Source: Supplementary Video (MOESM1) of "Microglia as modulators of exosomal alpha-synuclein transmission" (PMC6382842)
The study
The authors isolate exosomes from the blood plasma of Parkinson's disease patients and test how brain cells, especially microglia, respond to them in culture and in mice.

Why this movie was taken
To view patient plasma exosomes and living cells together. Cultured human microglia (HM, ScienCell) were stained with SiR-tubulin (microtubules, shown red) and LysoTracker (lysosomes, shown green per the figure legend). PKH67-labelled exosomes (a lipophilic membrane dye, shown blue per the legend) were added to the light-sheet chamber, and cells were imaged live for 60 min at 1 min per frame. Single merged panel, no clock or scale bar visible in the two frames seen. Unsure: how movie frames map to real time; the file has about 155 distinct frames, more than 60, and the first and last views look differently oriented, so it may include a turning three-dimensional view.

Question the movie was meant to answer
Where are the labelled exosomes relative to the cells and their lysosomes, and does this change over time?

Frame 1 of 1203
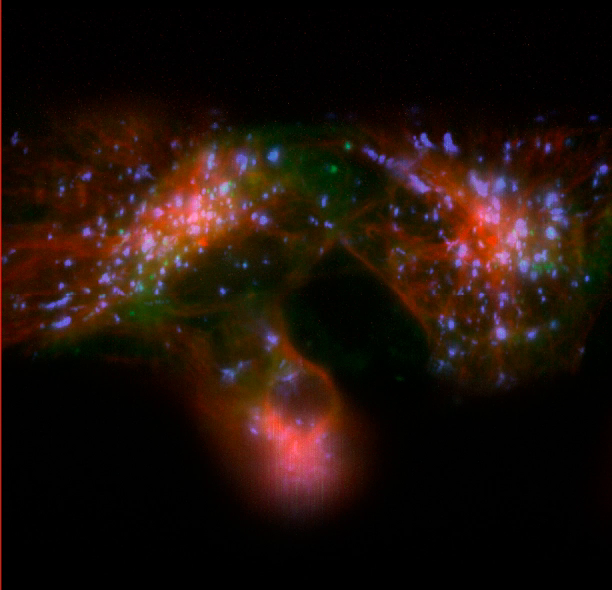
Microglia are the brain's resident phagocytes: they take in extracellular particles, including exosomes, and pass them through endosomes to acidic lysosomes for breakdown. Microtubules are the tracks, and in most animal cells dynein hauls this cargo inward toward the microtubule-organising centre beside the nucleus. The experiment asks whether patient plasma exosomes, labelled in their membranes with PKH67, reach and enter this pathway, with SiR-tubulin outlining the cells and LysoTracker marking acidic compartments.

Two spread microglia and a third, more rounded cell are in view. In the spread cells, microtubules converge on bright tubulin-rich centres, beside an oval dark zone in one that is probably its nucleus. Puncta assigned to PKH67 already pack around these centres and thin out toward the periphery, while the cell-free gap is nearly empty. That arrangement suggests the label is cell-associated and largely internalised, although a merged view cannot exclude particles on the surface. The larger spots are probably clusters or loaded endosomes, since single exosomes are below the resolution limit. LysoTracker is weaker and more diffuse, with few distinct spots and only occasional overlap. Because the dominant puncta are distributed much as lysosomes would be, the legend's channel assignment matters: dye transfer, bleed-through or swapped channels could mimic uptake.

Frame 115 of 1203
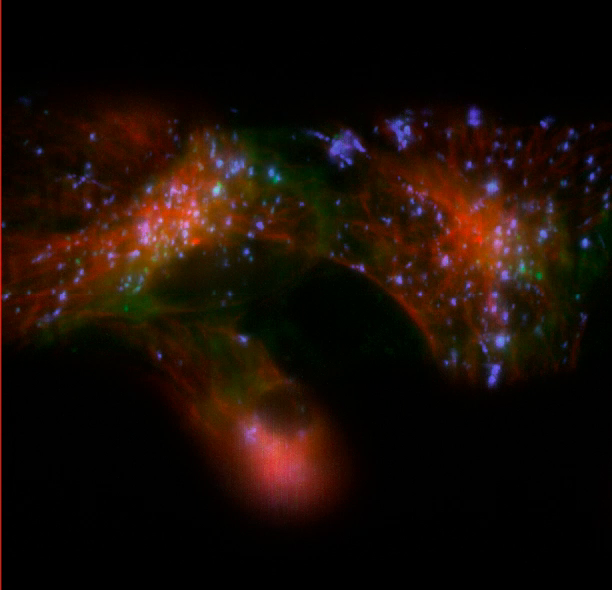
The microglia are actively moving the PKH67-assigned cargo while their microtubule centres stay nearly fixed. Puncta change position between successive views and at times line up in rows along the tubulin-rich arms. This supports the earlier inference that many are inside the cells, probably in endosomes carried by dynein and kinesin, although individual particles cannot be followed at this sampling. There is no simple inward sweep: in the cell across the gap, the bright clusters at the tubulin centre thin out, while large irregular clusters appear at its outer margins by the end. Those could be outward-moved or merging endosomes, or exosome aggregates coming into view, and some central loss may be bleaching or focal drift.

LysoTracker overlaps only a few puncta, so wholesale delivery to acidic lysosomes is not evident. Lysosomes travel the same way, so the motion does not settle the channel question.

The rounded cell's edge withdraws from the gap, whose pointed apex relaxes into a smooth arc, probably as cortical tension redistributes.

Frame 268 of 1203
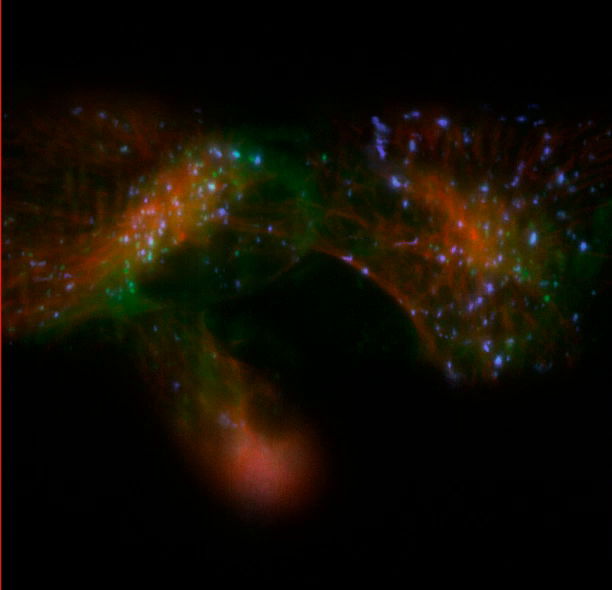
The microglia keep relocating PKH67-assigned cargo around persistent microtubule centres, with no net inward collection. The large clusters at the outer margin of the cell across the gap shrink or vanish within a minute. Later, one compact cluster holds its place at the tip of a tubulin-rich arm for about seven minutes, then breaks up as an elongated one appears just beyond it. Such quick turnover weakens my merging-endosome idea for the marginal clusters and fits loose aggregates on moving membrane or passing through focus, but the arm-tip cluster lasts too long for a focus artefact and may be a parked group of endosomes. Smaller puncta sit along the microtubule bundle bordering the gap, consistent with transport there, though none can be tracked.

LysoTracker puncta become more distinct beside both centres, some touching or overlapping PKH67 spots while many stay separate. This could mean some cargo is reaching acidic compartments, but PKH67 and tubulin signals fade together, probably through bleaching, which would unmask LysoTracker without new acidification or delivery.

The rounded cell narrows and its edge retreats further from the gap, probably through cortical contraction or lost adhesion.

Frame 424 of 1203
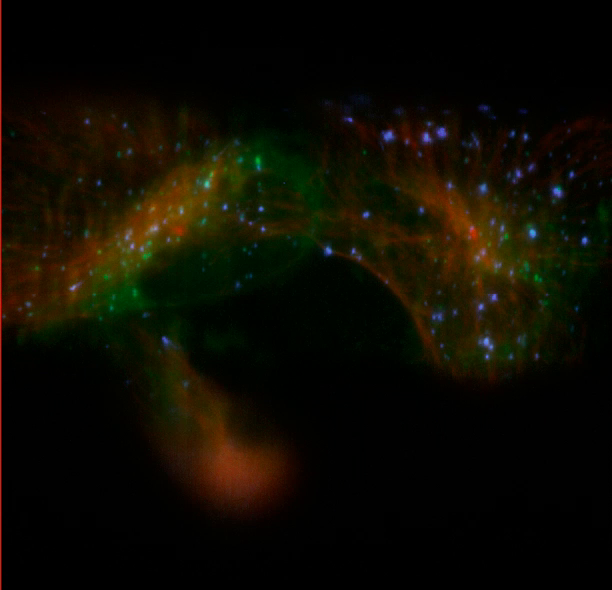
The spread microglia still hold PKH67-assigned cargo around their microtubule centres, but that cargo is becoming less mobile. Over these minutes roughly half of the brightest puncta are found at the same place a minute later, against about three in ten at the start of the hour, and LysoTracker puncta settle too. More endosomes or lysosomes are probably tethered or pausing, although fading also removes dim, moving spots from view. A compact tubulin focus, probably the centrosome, stays in each cell. In the cell across the gap, several large round spots, some overlapping LysoTracker, recur at nearly the same places, as a slow or tethered pool would, while other cargo keeps moving.

In the rounded cell's arm, a large ragged chain appears suddenly, disperses within a few minutes, and is followed by a compact spot and then a thin streak along the arm. This offers an alternative to my loose-aggregate reading: fast cargo may be caught at successive positions during a stack scan, though tubular endosomes or surface aggregates remain possible.

LysoTracker hardly fades as PKH67 and tubulin dim, so greater lysosomal delivery is not shown. The rounded cell's arm thins and its body shifts away from the gap, consistent with continued retraction.

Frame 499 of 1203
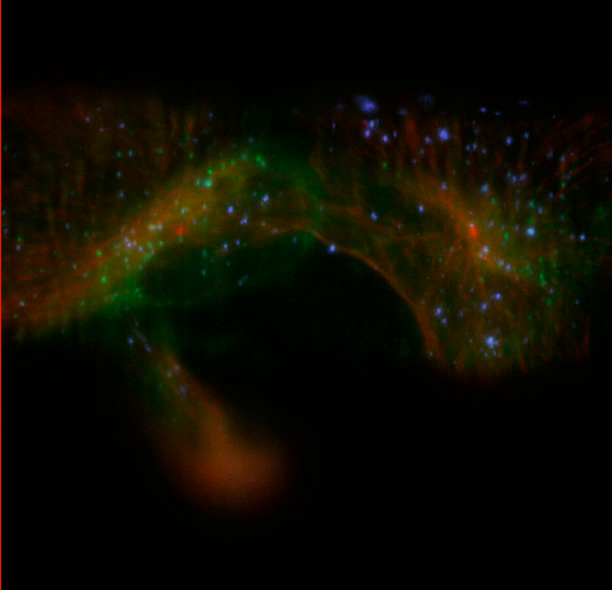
The spread microglia now hold most of their PKH67-assigned cargo nearly still, with a smaller mobile pool. About seven in ten of the brightest puncta keep their place from one minute to the next by the end, so trafficking has slowed markedly during the hour; the cause is not shown. In the cell across the gap, large spots beside the centrosome, at the gap's apex and in the outer lobe recur at nearly the same places, strengthening the idea of tethered or slow endosomes. Farther out, a large round spot disappears within a minute, a row of smaller spots appears nearby along the radial microtubules, and an elongated cluster follows there and then fades. The round compartment may have split or been carried off, but a change of focus is equally possible. Marginal clusters also regroup at the cell edge without moving inward.

In the rounded cell's arm, a compact spot becomes a streak lying slightly nearer the body, then is lost, as expected of brief transport along microtubules.

Most LysoTracker puncta beside the second cell's centrosome remain separate from PKH67 spots, but in the first cell about half now coincide with one, several times more than chance placement. Many of these may be older mixed compartments unmasked as PKH67 fades, so new delivery is not shown. The rounded cell's body shifts only slightly farther from the gap.

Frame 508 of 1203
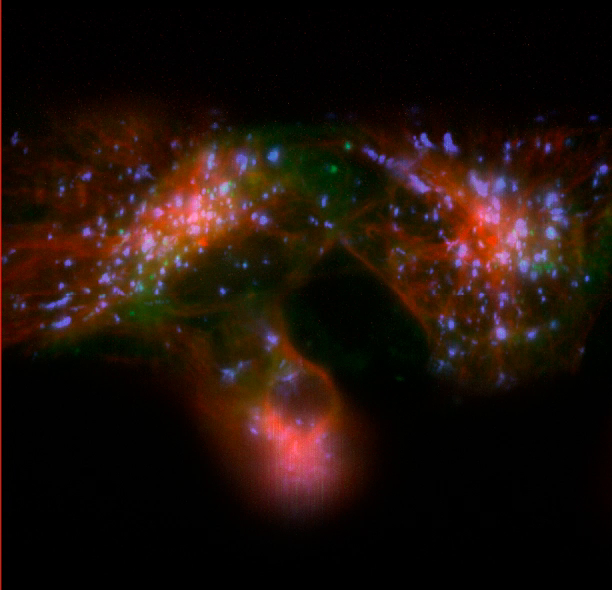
The cells did not rebound to an earlier state: the movie returns to its starting time point. Everything stays still, then between neighbouring frames all three microglia regain the opening arrangement, with bright tubulin, abundant PKH67-assigned puncta and a pointed gap apex. Sixty distinct states came before, matching the hour at one per minute, and microglia could not rebuild shape and cargo load at once.

The jump sets the end of the recording beside its beginning. Early on, PKH67-assigned cargo is packed around both centrosomes; by the end that signal has fallen by about 85%, tubulin there by about 60%, while LysoTracker has hardly faded. LysoTracker puncta therefore stand out more, mostly apart from PKH67 in the second cell but about half of them coinciding with it in the first. Cargo breakdown or dispersal could contribute to the PKH67 loss, but with tubulin fading too, bleaching is a simpler main cause, and no net delivery to lysosomes is shown.

Both centrosomes shift slightly in the same direction, suggesting drift of the view. The rounded cell moves considerably farther, and its broad contact, with PKH67 clusters around a dark round zone that is probably its nucleus, becomes a thin arm, so its retraction is largely real.

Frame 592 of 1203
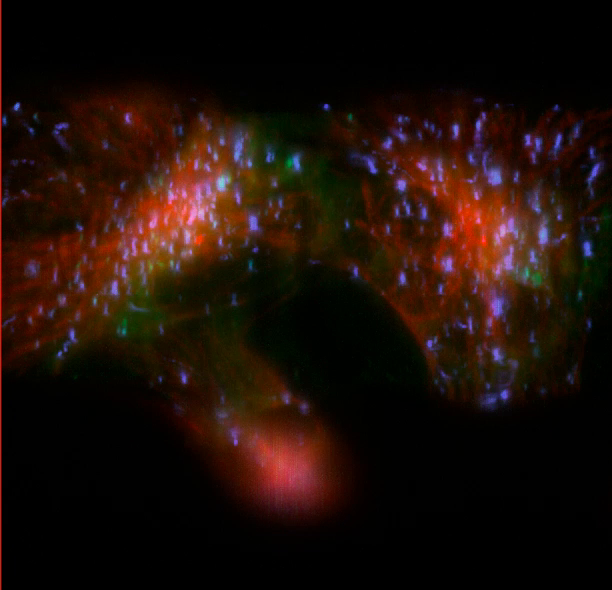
The microglia appear to be going through the same early remodelling again, now seen from a tilted angle, so this is probably the same recording and not new behaviour. The gap's pointed apex again becomes a smooth arc, the rounded cell again draws away, and PKH67-assigned clusters reappear at the outer margin of the cell across the gap, as they did early in the first pass.

Spots in all the cells are stretched along one shared direction, as expected from poorer depth resolution in a tilted volume, so the stretching is not evidence of tubular endosomes. The rounded cell's probable nucleus narrows to a sliver, and tilt may exaggerate this.

From this angle, PKH67 cargo still crowds both centrosomes and lies among the microtubules, with the gap empty. That favours cell-associated, probably internal cargo, although surface particles remain possible. A few distinct LysoTracker spots lie beside the second centrosome, and another abuts a PKH67 spot in the first cell, so overlap remains limited.

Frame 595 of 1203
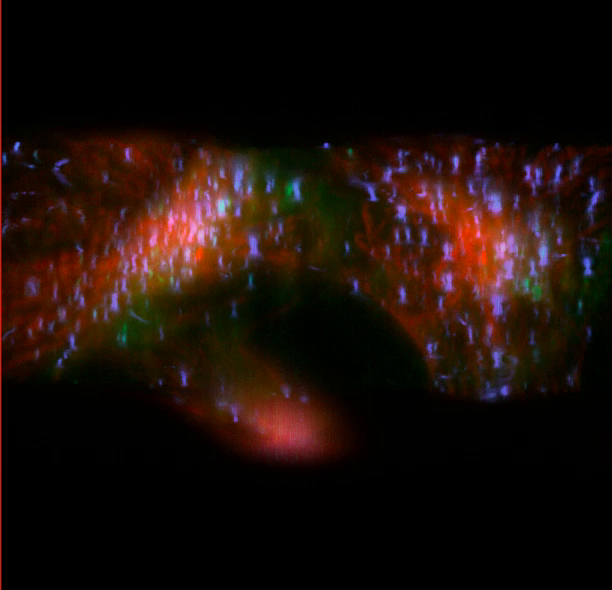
The microglia show no biological change here: the same PKH67-assigned puncta keep their neighbours as the volume tilts further, so the rounded cell is not contracting despite looking flatter. Its bright body closes on the puncta bordering the gap more than the spread cells foreshorten, implying that it lies at a different depth, as expected if it is rounded up and taller. Its probable nucleus is now hidden behind the glow, so the narrowing I noted at frame 592 is at least partly projection.

The tilt also tests co-localisation. In the first cell, one LysoTracker spot still lies beside a PKH67 spot, as close neighbours would, while another near the gap keeps both signals superimposed, making true overlap there more likely, though depth blur limits this.

Most puncta stretch further along the blur axis, but a curved PKH67 strand near the rounded cell's arm crosses it and steepens. It may be a tubular endosome or cargo moving during the stack scan.

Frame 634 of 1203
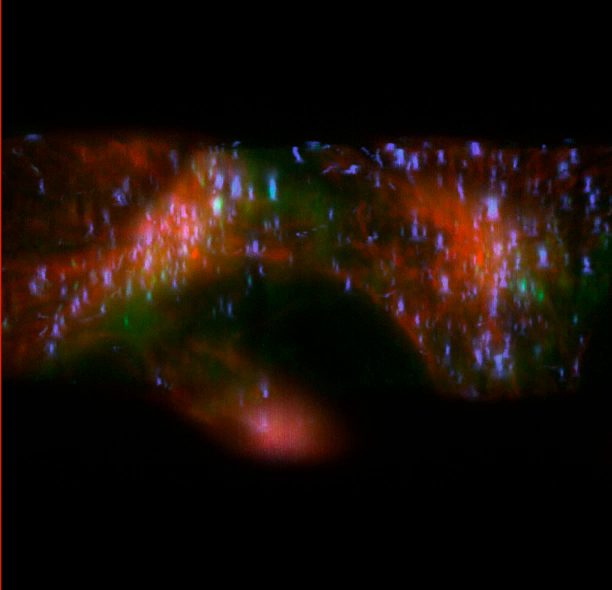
The microglia keep moving PKH67-assigned cargo while both centrosomes and the cells' layout stay nearly fixed, and the steady viewing angle means this is motion, not rotation. Evenly spaced dotted rows appear briefly, first in the region joining the spread cells and then along the second cell's radial microtubules. Such spacing is what one fast carrier would leave if caught plane by plane during a stack scan, supporting that idea over stable tubular endosomes. A large branched cluster at the second cell's margin builds up and breaks apart again, possibly a surface aggregate or a similar scan trace.

In the first cell, a LysoTracker spot stays with its PKH67 neighbour and ends superimposed on it, which may be docking, fusion or alignment in depth. The overlap near the gap, which I favoured as real, is no longer evident, so that case weakens. A brief LysoTracker streak in the second cell carries little PKH67, probably a lysosome moving independently. Lysosomal delivery still looks sparse.

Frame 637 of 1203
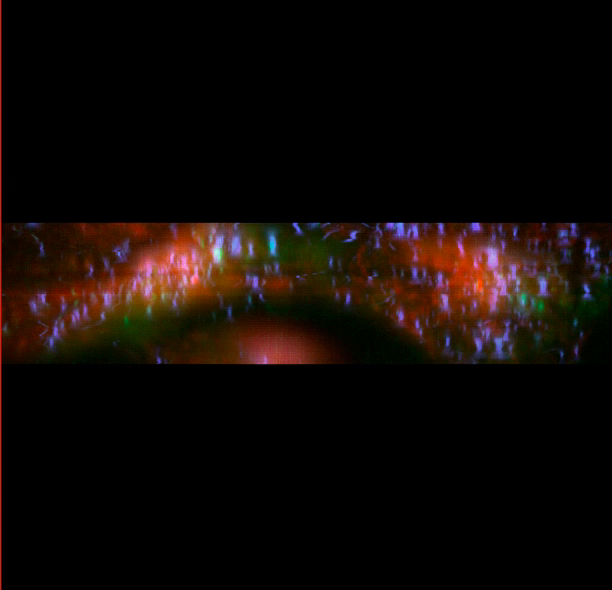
The microglia have not visibly changed: the puncta keep the same neighbours while the volume tips steeply, so the gap's collapse and the rounded cell's apparent approach are projection.

The tilt separates depths. The rounded cell's tubulin-rich glow shifts past a PKH67-assigned spot that had lain beside it, so this spot probably belongs to the arm or a shallower surface, not the thick cell body. This supports the cell standing taller than its spread neighbours, although its glow is blurred and cut off by the volume's edge.

In the first cell, one LysoTracker spot still partly overlaps its PKH67 neighbour, and another pair nearer the second cell stays superimposed. Chance alignment in depth is now less likely, favouring docking or a shared compartment, but channel bleed-through remains possible and such cases are few.

The dotted row stays thin while most puncta are stretched in depth, consistent with a moving carrier caught briefly at each position. However, the row flattens with the tilt and shows no clear climb through the planes.

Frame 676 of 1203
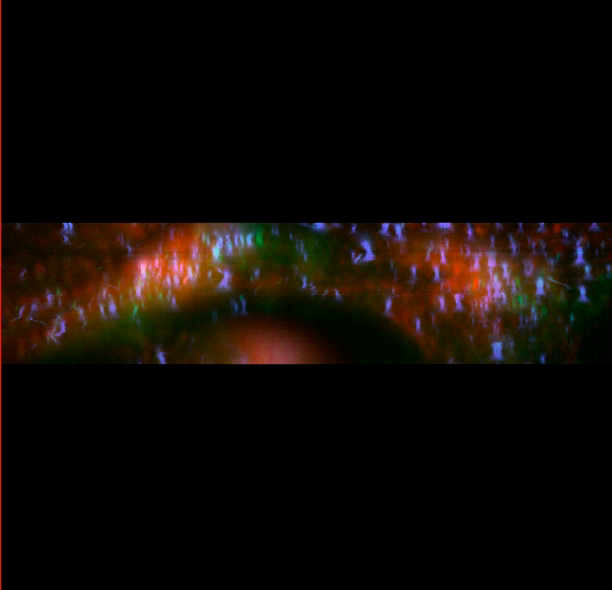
The microglia keep PKH67-assigned cargo moving around two nearly fixed tubulin centres while the viewing angle holds steady, so these changes happen in time. Many puncta now have a symmetric hourglass outline, as a small stationary object would when blurred above and below focus. Others, mainly in the region joining the spread cells, are oblique streaks or hooks that change from one view to the next. This supports separate slow and mobile pools. The slant also fits cargo moving sideways while the stack is scanned through depth, which the flattened dotted row did not show, although tilted tubules remain possible.

The overlapping LysoTracker–PKH67 pair nearer the second cell becomes mostly LysoTracker, overlaps again, then is LysoTracker-dominated. This weakens my shared-compartment reading and fits brief contact, or signals offset by motion between channels. The first cell's pair still overlaps, so a few docked or delivered cargoes remain plausible. Puncta at the second cell's margin thin out, through dispersal, focus loss or bleaching.

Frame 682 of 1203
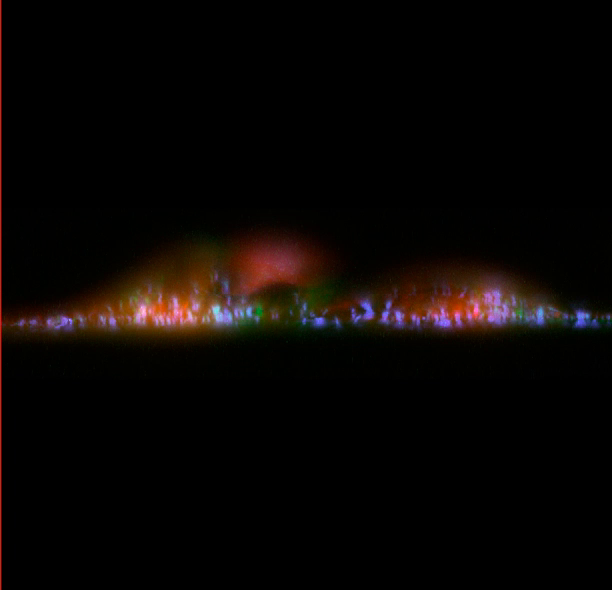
The microglia have not changed; the volume has tipped almost edge-on, showing how they sit on the substrate, assuming that their flat side is the attached one. The spread cells form low mounds, thickest around their microtubule centres and tapering outward. The rounded cell's tubulin-rich body rises well above this layer, confirming that it is taller. A dark dome beneath its glow may be the nucleus I inferred earlier or a space under the lifted body.

Sharp PKH67-assigned puncta lie mostly in a thin layer near the base, with some reaching higher around the centres. They do not trace the mounds' upper outline, which argues against exosomes merely coating the exposed surface and favours internal cargo. Attachment underneath remains possible, and blur may hide higher puncta.

LysoTracker spots share this layer. The first cell's pair still overlaps edge-on, supporting docking or shared contents, while its LysoTracker-dominated neighbour stays distinct, so delivery still looks limited.

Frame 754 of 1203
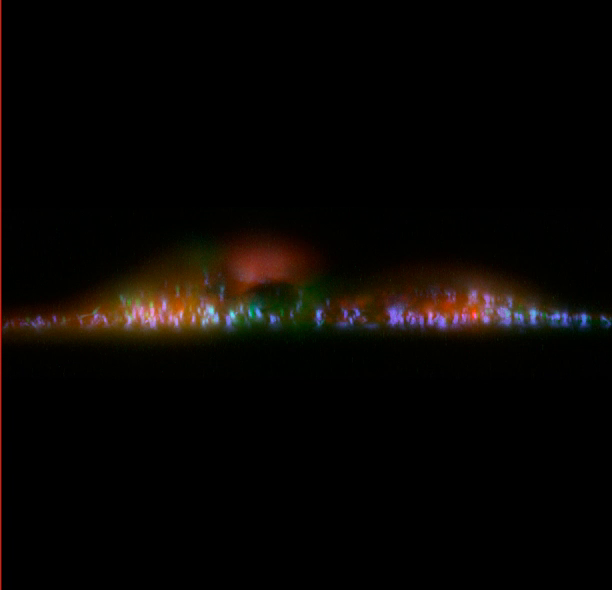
The microglia keep shuttling PKH67-assigned cargo within the thin layer near the substrate, and the steady edge-on view makes these changes real in time. Irregular clusters between the two mounds swell, arch and break into separate spots, yet stay low, while puncta at the second cell's outer edge regroup into a row. Transport therefore looks mainly lateral, as expected along microtubules in flattened cytoplasm. This view cannot show movement toward or away from the viewer.

The LysoTracker-dominated spot I called distinct at frame 682 gains PKH67 signal, turns LysoTracker-dominated again, then looks mixed. This fits brief contact between mobile compartments better than steady filling of a lysosome, though this projection stacks separate objects along the line of sight. Its neighbouring pair remains mixed for most of the interval, so a little docking or delivery stays plausible.

The rounded cell remains tall and shifts only slightly. The dark dome beneath its glow persists, so it is a stable structure, but nucleus and underlying space remain indistinguishable.

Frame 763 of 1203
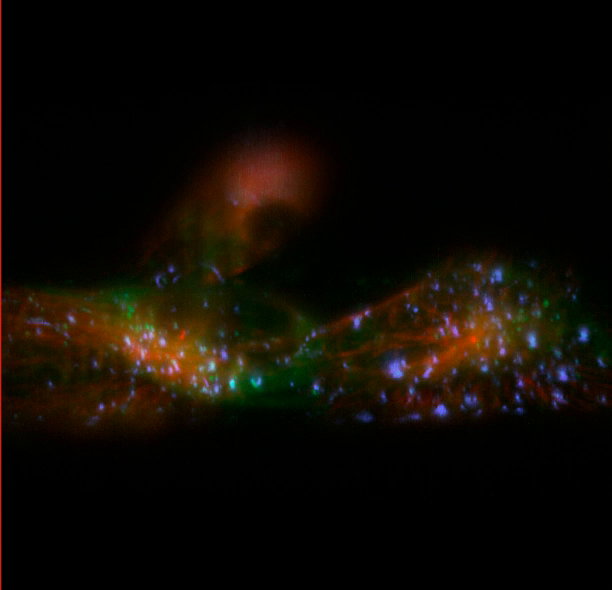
The microglia have not visibly remodelled; the volume has turned on through edge-on, so the cells now appear mirrored and structures that were stacked along the line of sight are separated. The rounded cell's dark dome now appears as a round zone partly enclosed by tubulin-rich cytoplasm. I called nucleus and underlying space indistinguishable at frame 754, but this shape favours a nucleus. A larger oval dark zone beside the first cell's microtubule centre is probably its nucleus. It holds few PKH67-assigned puncta, while many crowd the adjacent centre, as expected of cytoplasmic endosomes.

The mixed LysoTracker–PKH67 signals resolve into two cases. One spot remains nearly superimposed, while in its neighbour a LysoTracker crescent cups a PKH67 spot. The crescent fits touching compartments or partial mixing, though motion between channel exposures could also offset them. Most other PKH67 cargo lacks such a partner, so lysosomal delivery still looks limited.

Curved PKH67 strands lie at the base of the rounded cell's arm, either tubular endosomes or scan traces of moving cargo.

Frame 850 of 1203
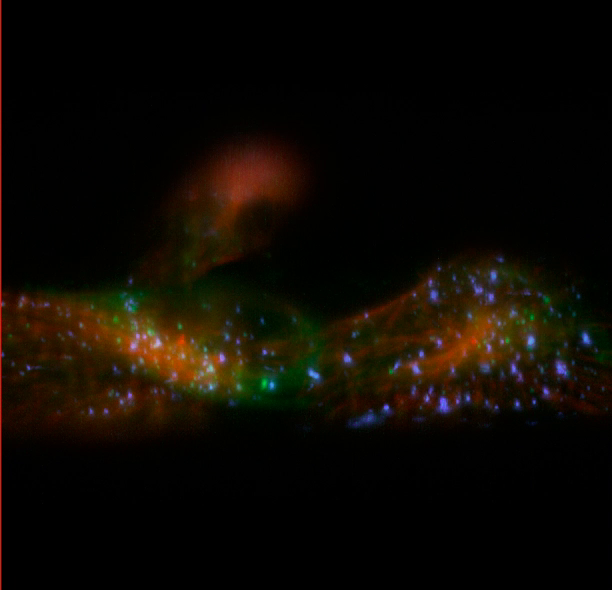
The microglia keep moving PKH67-assigned cargo through a stable layout of microtubules and nuclei, and in the most conspicuous pair lysosomal contact does not become lasting mixing. In the first cell, the cupped and superimposed LysoTracker–PKH67 signals crowd together, spread into a short row, and end as a distinct LysoTracker spot beside a PKH67 spot. Their adjacency through the later views suggests docking or brief contact, while the separation weakens my reading of shared contents for this pair.

In the second cell, a large round PKH67 cluster at the tip of a tubulin-rich arm breaks up within about two minutes and smaller, irregular spots appear toward the margin. This is the arm-tip event described at frame 268, replayed from another angle; an elongated cluster appears beside it as it shrinks, so splitting or transport looks likelier than simple focus loss.

In the rounded cell's arm, PKH67 streaks appear at its base, then nearer the body, then largely vanish, the replay of the ragged chain seen before frame 424. That fits inward transport, though they may be different carriers. The body shifts slightly farther from the gap, consistent with slow retraction.

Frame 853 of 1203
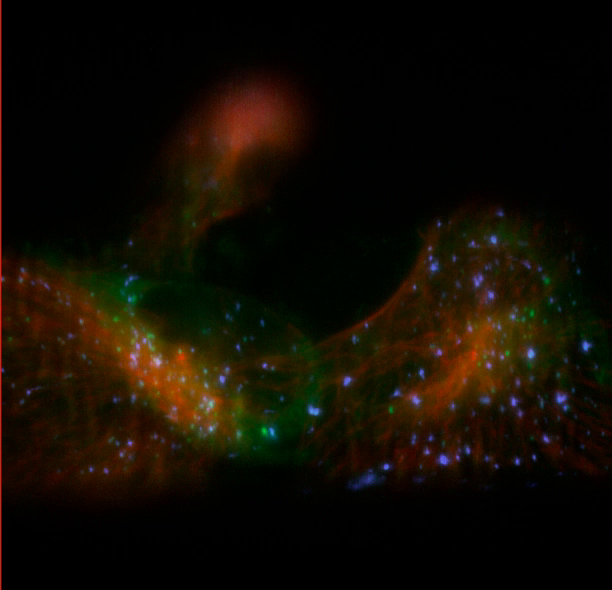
The microglia have not visibly changed: the same puncta keep their neighbours while the volume turns on to an exact mirror of the opening view, so the rounded cell's apparent departure and the widening gap are projection.

The opened view again separates the first cell's perinuclear layout. Its compact tubulin focus, probably the centrosome, sits at the edge of a large oval dark zone, as expected beside a nucleus. PKH67-assigned cargo is crowded on the centrosome side, where dynein-driven transport would gather endosomes. A few spots project onto the oval and probably lie in cytoplasm above or below the nucleus. Diffuse LysoTracker signal rims the oval without forming spots, so it does not identify acidic compartments.

The LysoTracker spot and its PKH67 partner remain side by side at this angle too, unlike in the view just before, supporting two neighbouring compartments, docked or merely close, rather than one filled lysosome. Because this projection only mirrors the opening one, it adds no new depth information. The dim elongated PKH67 cluster still lies at or just beyond the second cell's tubulin-rich margin, favouring a surface or substrate-bound aggregate there.

